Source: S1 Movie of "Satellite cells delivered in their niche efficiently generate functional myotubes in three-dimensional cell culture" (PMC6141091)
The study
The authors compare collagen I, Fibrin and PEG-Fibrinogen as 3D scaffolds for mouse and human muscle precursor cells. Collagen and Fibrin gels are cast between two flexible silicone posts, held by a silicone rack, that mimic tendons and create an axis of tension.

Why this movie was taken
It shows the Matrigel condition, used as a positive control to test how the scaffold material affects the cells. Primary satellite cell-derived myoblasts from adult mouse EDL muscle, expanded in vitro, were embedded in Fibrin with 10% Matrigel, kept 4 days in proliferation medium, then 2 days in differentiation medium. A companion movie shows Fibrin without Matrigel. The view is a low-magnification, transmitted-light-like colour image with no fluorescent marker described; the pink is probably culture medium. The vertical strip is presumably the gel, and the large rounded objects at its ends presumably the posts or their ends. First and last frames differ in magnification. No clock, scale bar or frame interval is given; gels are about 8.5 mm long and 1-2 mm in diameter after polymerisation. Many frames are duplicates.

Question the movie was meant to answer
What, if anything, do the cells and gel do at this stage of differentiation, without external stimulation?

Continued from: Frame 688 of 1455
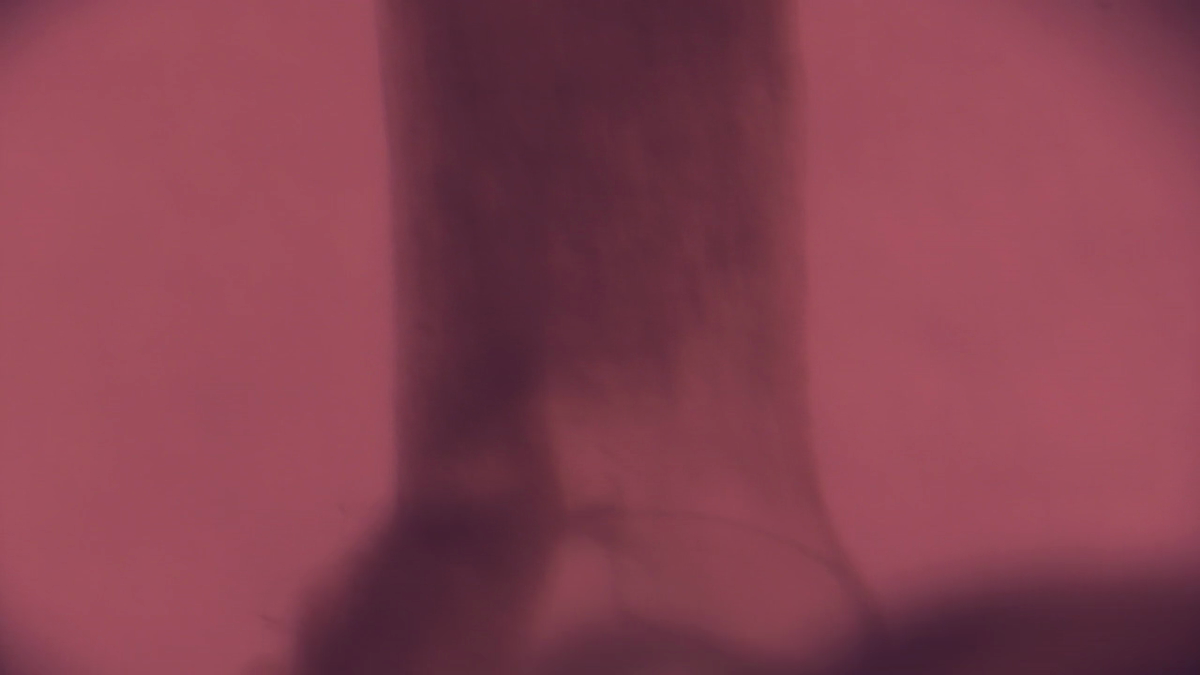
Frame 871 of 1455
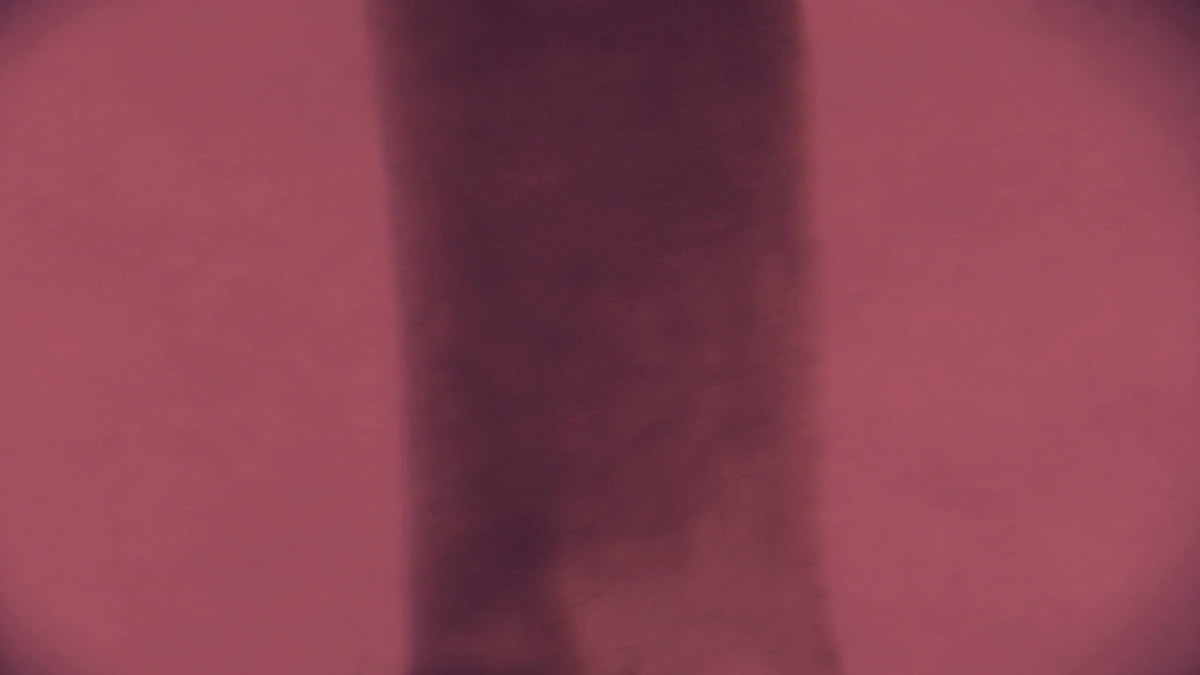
The engineered muscle goes from rest back to repeated contraction. With the lower anchor in focus, the tissue first lies still. Near frame 727 a single twitch throws the band toward the rack side, while the background stays put and the limb and post shaft move slightly toward the upper post; stillness returns for several moments. From about frame 745 the contractions no longer leave long pauses. Band, limb and shaft keep shifting along the axis, the shaft by up to about two percent of the band's width, while the broad base hardly moves along it. The post itself is being bent, which links tissue movement to force on silicone.

Myotubes seem to switch from occasional synchronous firing to sustained, irregular activity. What restarts them is unknown.

The anchor also shows remodelled matrix. The arched line is a taut cord from the thick limb's inner edge to the sheet's outer margin, with a thin film below it, probably compacted fibrin at the sheet's border. Curled fibres on the thick limb may be loose fibrin or debris. The later move up the band is a change of view.

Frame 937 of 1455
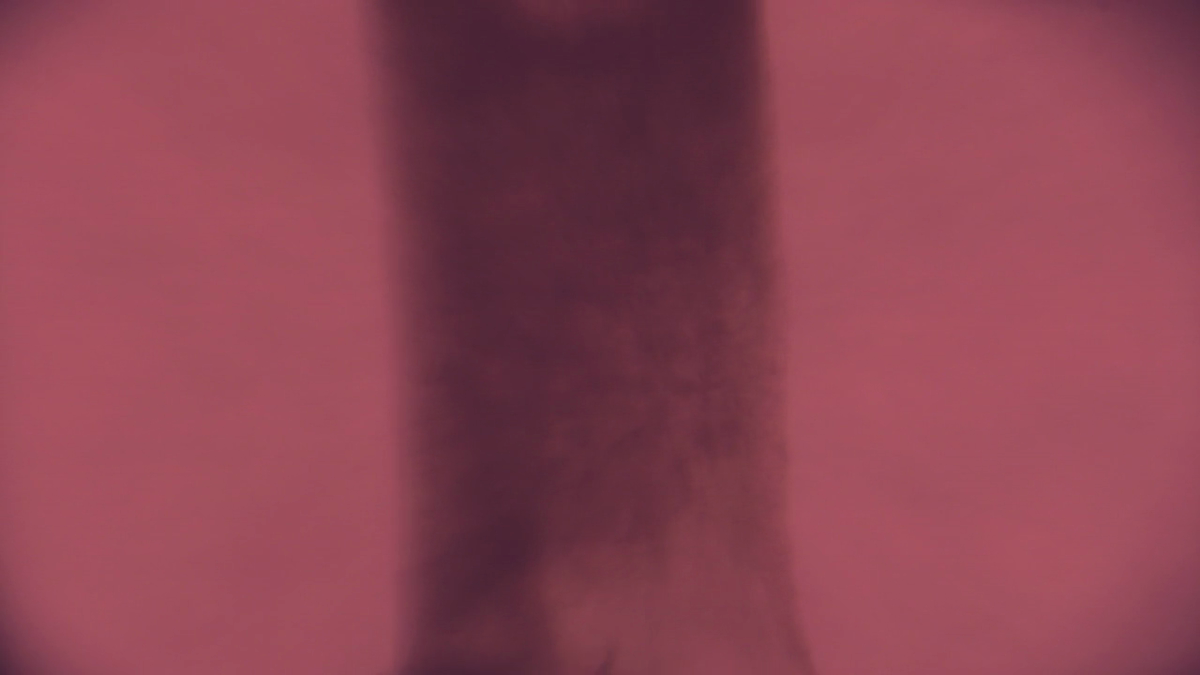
The engineered muscle keeps contracting along its axis. The view slides at first, but from about frame 889 the background is still, and the upper band repeatedly moves down while the region near the thin sheet moves up, then both return. The two parts approach and separate within about three frames, several times over, so the middle of the band itself is shortening. Groups of myotubes contracting against the posts, with recoil between, explain this; a shift of the field would carry both parts the same way.

The band also swings toward the rack side and back during these cycles, so shortening and bending still occur together. The light patch at the upper end comes and goes as the upper tissue is pulled down and released, though focus may contribute.

By the end the band looks narrower. A shortening muscle of constant volume should thicken, so a slight magnification change with refocusing fits that step better. The thinner side shows granular mottling, probably uneven cell and fibrin packing, but still no identifiable myotubes.

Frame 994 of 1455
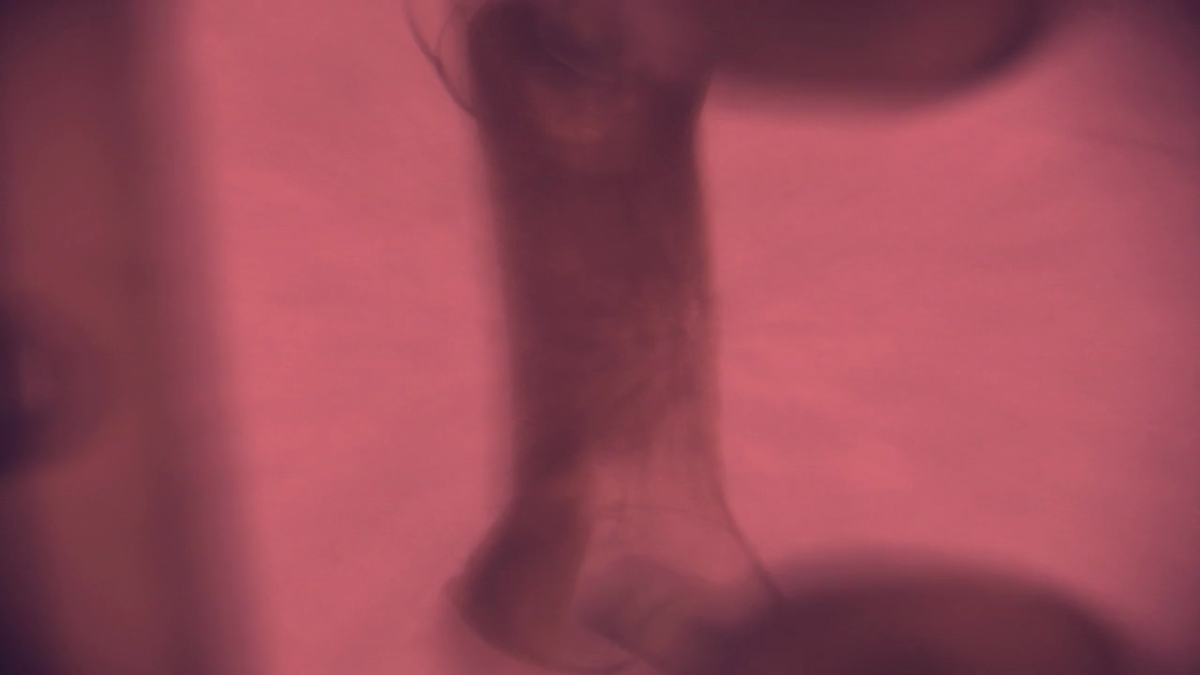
The engineered muscle continues to twitch between changes of view. In both stable spells, with rack and post bases steady, the tissue near the upper post moves down and the lower attachment moves up, then they part again, changing their separation by two to three percent. Each change takes only about three frames. Myotubes are therefore still contracting together strongly enough to bend both posts. As the view widens in steps, band width and the gap between post bases shrink by about the same factor, so those steps are not shortening.

The light patch seen earlier at the upper end belongs to the tissue's fold at the upper post. It moves along the axis with each contraction, so its coming and going fits axial shortening, although small changes in magnification or focus also shift it.

With both ends visible, the tissue is more evenly light-blocking near the upper post and splits into dense limb and thin sheet only toward the lower one. Cells have probably compacted the fibrin unequally at the two anchors. The final refocusing blurs the mottling, so the lengthwise streaks there do not establish aligned myotubes.

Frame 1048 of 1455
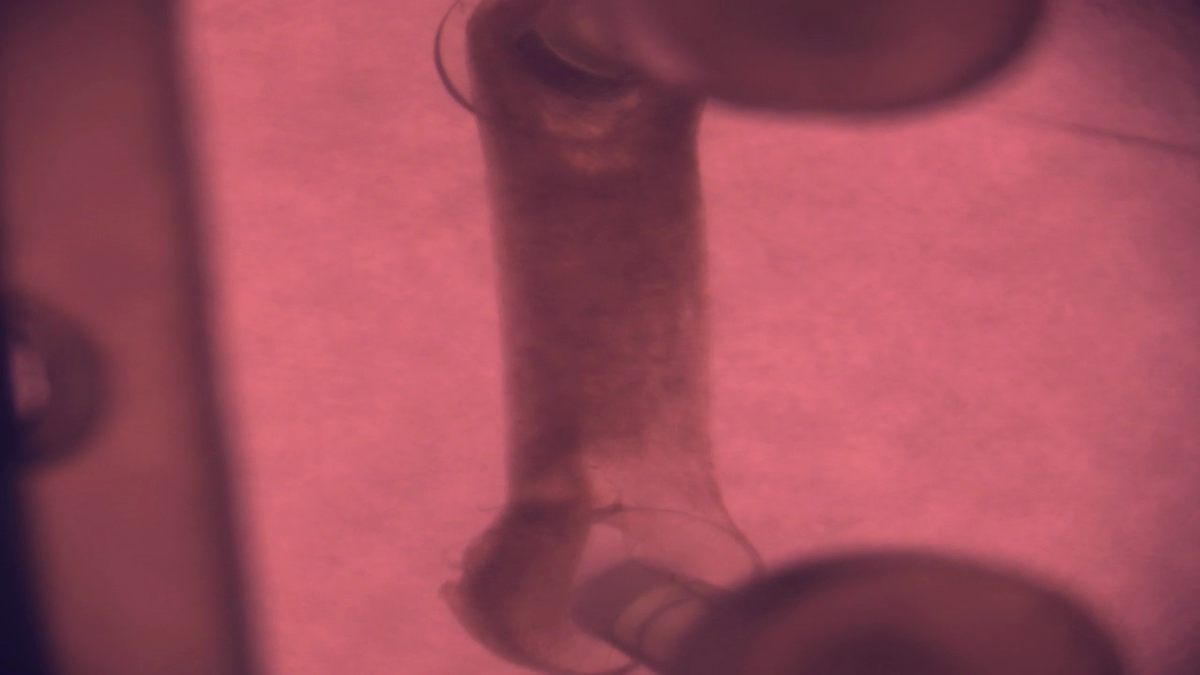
The engineered muscle is contracting vigorously. After an initial refocus, the rack and both post bases are fixed, yet the upper fold and lower loop move toward and away from each other again and again, by up to about two and a half percent of the tissue between them. The largest changes are complete within about three frames. The band is slightly wider when it is short, by about one percent, as expected of a muscle that keeps its volume, so this is true shortening and not a change of magnification.

Synchronous firing of many myotubes would pull both posts inward at this speed, and recoil of silicone and matrix would return them. The intervals are uneven, so no pacemaker-like rhythm is evident.

Sharper focus supports the idea that the tissue transmits force as a loop: a dark opening now shows beneath the upper post, and the lower post's shaft enters the gap beside the thick limb. The mottling thins toward the lower sheet, consistent with fewer cells and less compacted fibrin there. A thin arc also extends beyond the tissue at the upper post, probably the outline of its end cap.

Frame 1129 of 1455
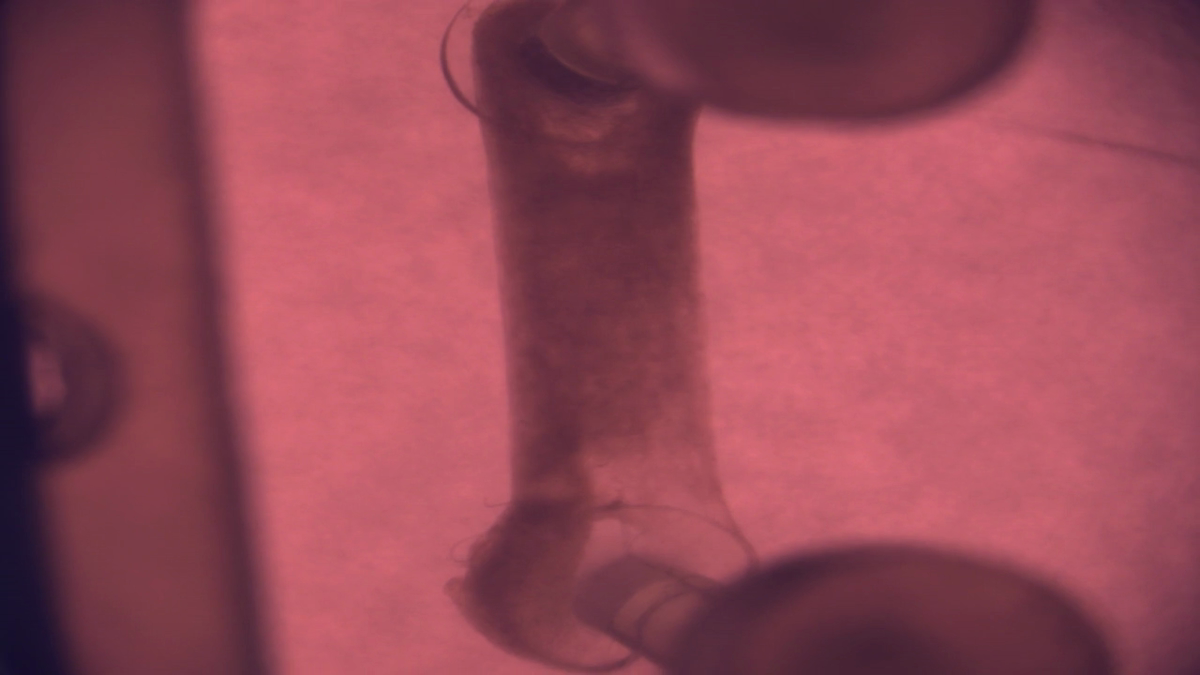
The engineered muscle keeps up its irregular contractions. Until the view changes, its upper fold and lower loop repeatedly draw together and part by about two percent, always in opposite directions, with rack and post bases still. Some shortenings come singly and others cluster, so the tissue does not always return to full length between them. Myotube groups firing at different times, sometimes together, would give this mixture of large and small contractions.

The band also swings sideways by up to about three percent of its width, but not in step with the shortening. The swing is therefore probably a by-product of off-centre pull and springing posts, and is a poorer measure of contraction than the distance between the ends.

The late change is a small drop in magnification with a refocus: rack and post bases move inward together. The slightly wider view brings more of the thin outline beneath the lower post into sight. That rim probably belongs to an end cap that keeps the loop from slipping off. The arched line above the shaft is flatter and ends in the sheet's margin, so it is more likely the border of a fibrin film.

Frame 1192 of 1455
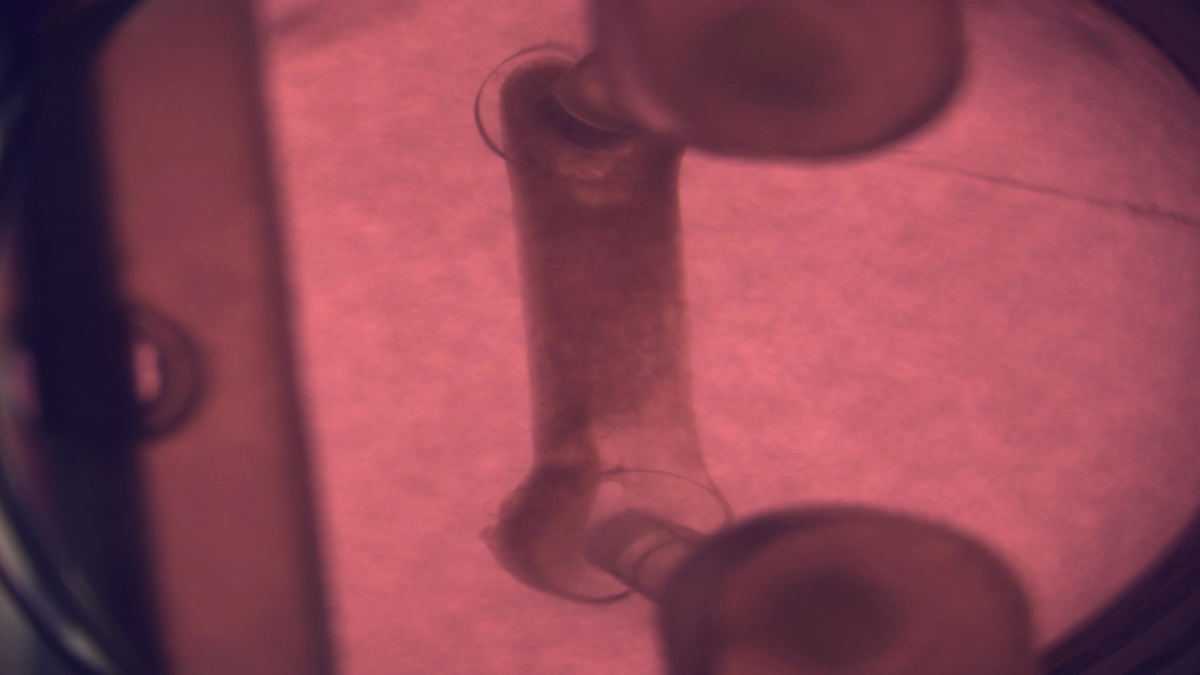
The engineered muscle contracts throughout this interval. The early change is another drop in magnification, with band and gap between post bases shrinking alike. After that, rack and bases are steady while the two looped ends draw together and part by about two percent, many times. The outline around the upper fold and the rim beneath the lower loop move with the tissue, in opposite directions, so the free ends of both posts are being pulled inward while their bases hold.

That is how a cantilever loaded by contracting muscle should behave, and it makes sway in the medium an unlikely cause. Myotubes probably fire in loosely coordinated groups, because the contractions vary in size and spacing.

The wider view brings both attachments in at once. A rounded outline curves around the upper fold and a similar rim passes beneath the lower loop, which supports end caps at both posts. Tissue at both ends is probably retained by wrapping beneath a cap, but only the lower end divides into a dense limb and a thin sheet, so the uneven compaction there persists.

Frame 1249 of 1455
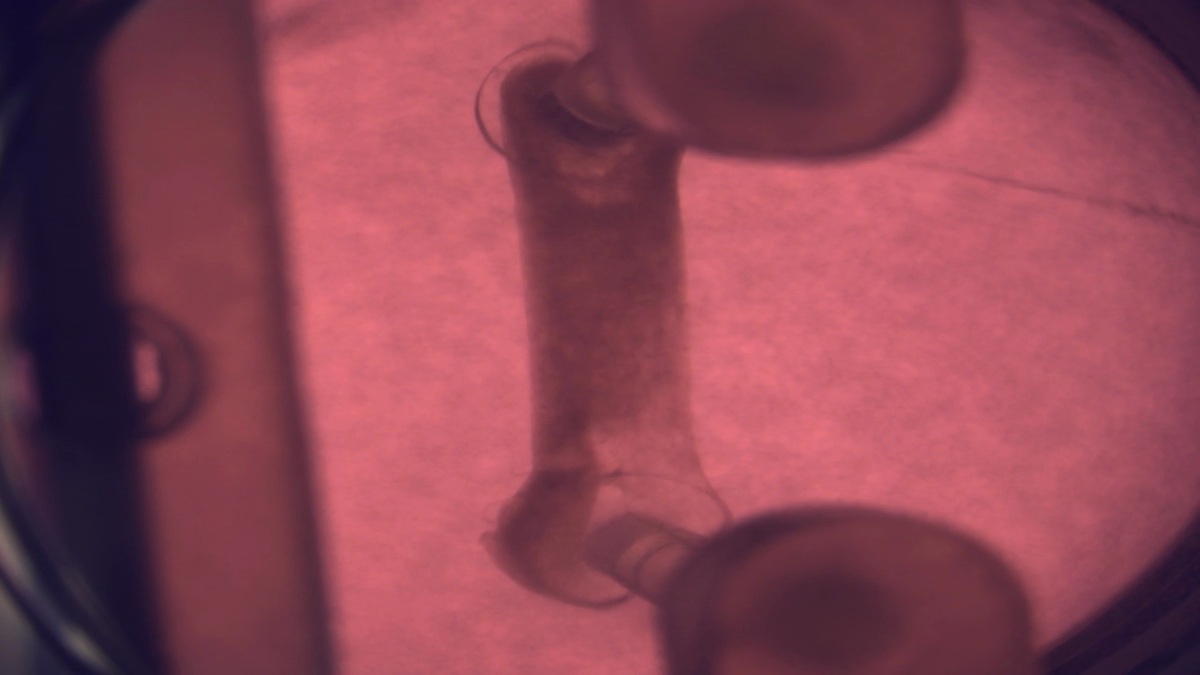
The engineered muscle is still twitching, with no sign of tiring. The upper fold with its cap outline and the lower loop with its rim approach and separate by about two percent, reversing a dozen times among the moments compared, while the rack and both post bases stay put. Because those references do not move, a change of magnification cannot explain it.

The tissue alternates between short and long states within about three frames, too fast for viscoelastic creep of the matrix or traction by unfused cells. Active myotubes pulling on elastic posts remain the best explanation. The maximum length is reached several times, so relaxation between contractions is sometimes complete enough to let the posts spring out. At other moments the tissue hovers at intermediate lengths, as overlapping contractions of different myotube groups would produce.

The middle of the band swings sideways as well, by more than three percent of its width. Individual myotubes remain hidden, so how many take part in each contraction is unknown.

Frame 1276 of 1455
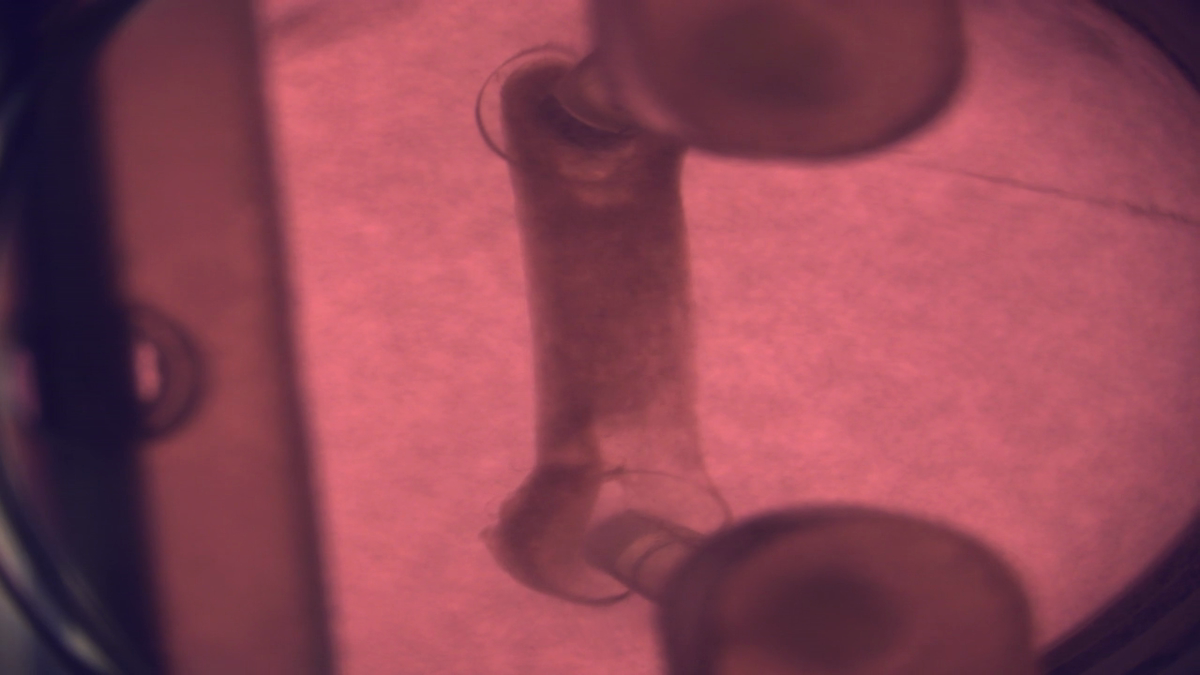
The engineered muscle goes on contracting by itself. The upper cap outline and lower loop draw closer and part several times, by about one and a half percent, while the rack and both broad post bases stay still. At the same time the band shifts away from the rack and returns. The ends move in opposite directions, which neither a magnification change nor a passive sway would produce with the bases fixed.

Groups of myotubes contracting together bend both flexible posts inward. Because the posts project from one side, that pull can also swing the band, with silicone and matrix recoil restoring it. This requires calcium-triggered actomyosin force, although neither calcium nor myofibrils is visible.

The tissue does not reach its greatest length here, and the changes are smaller than in the preceding interval. Contractions may be closer together, so that relaxation is cut short, or fewer myotubes may be firing in step. The interval is short, so this may be no more than ordinary variation.

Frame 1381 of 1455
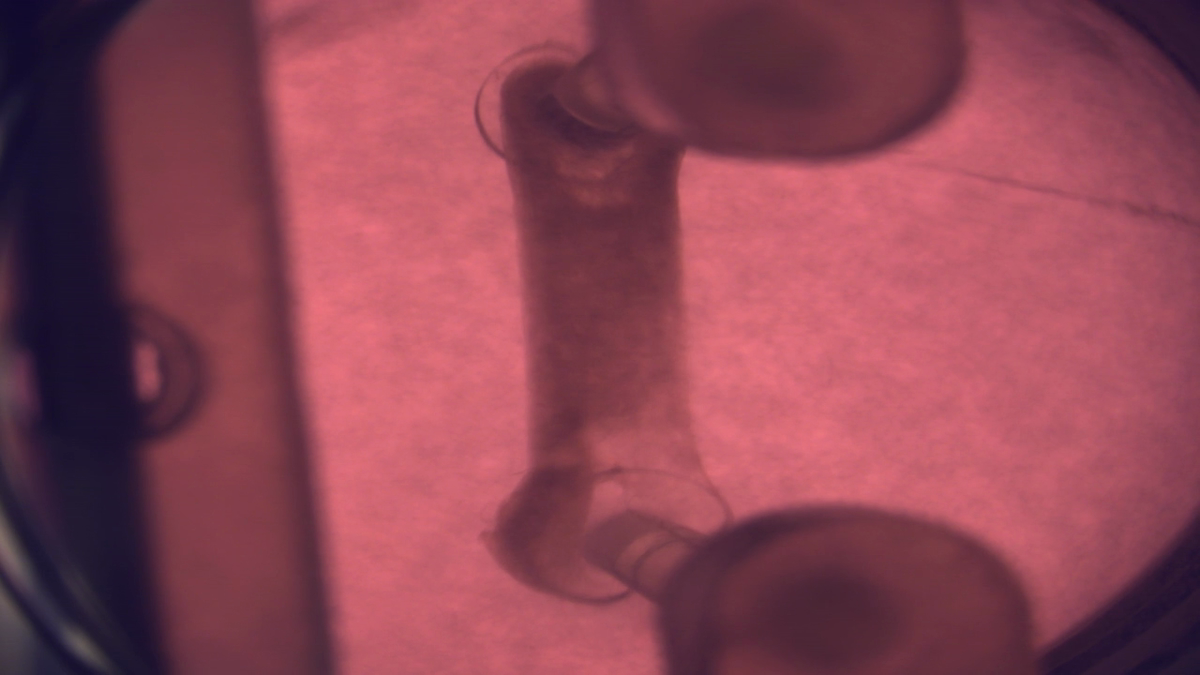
The engineered muscle repeats its contractions many times here. The two looped ends draw together and part by about two percent, with more than twenty reversals among the moments compared, while the rack and post bases stay still. Both attachments take part: the upper fold and cap move down as the lower loop and cap move up, so both posts are bent inward.

The amplitude does not fade from start to finish, whereas a passive sway in settling medium should die away. Each contraction therefore needs fresh energy, which myotubes supply by hydrolysing ATP at their myosin heads once calcium is released. Across this wide view, the band is about one percent wider when the tissue is short, as volume conservation predicts.

The middle band swings sideways too, but the swing and the shortening do not keep a fixed relation. Uneven pull by different myotube groups or springing of the posts could explain that. The spacing of the contractions is irregular, and without a known frame interval no rate can be given.

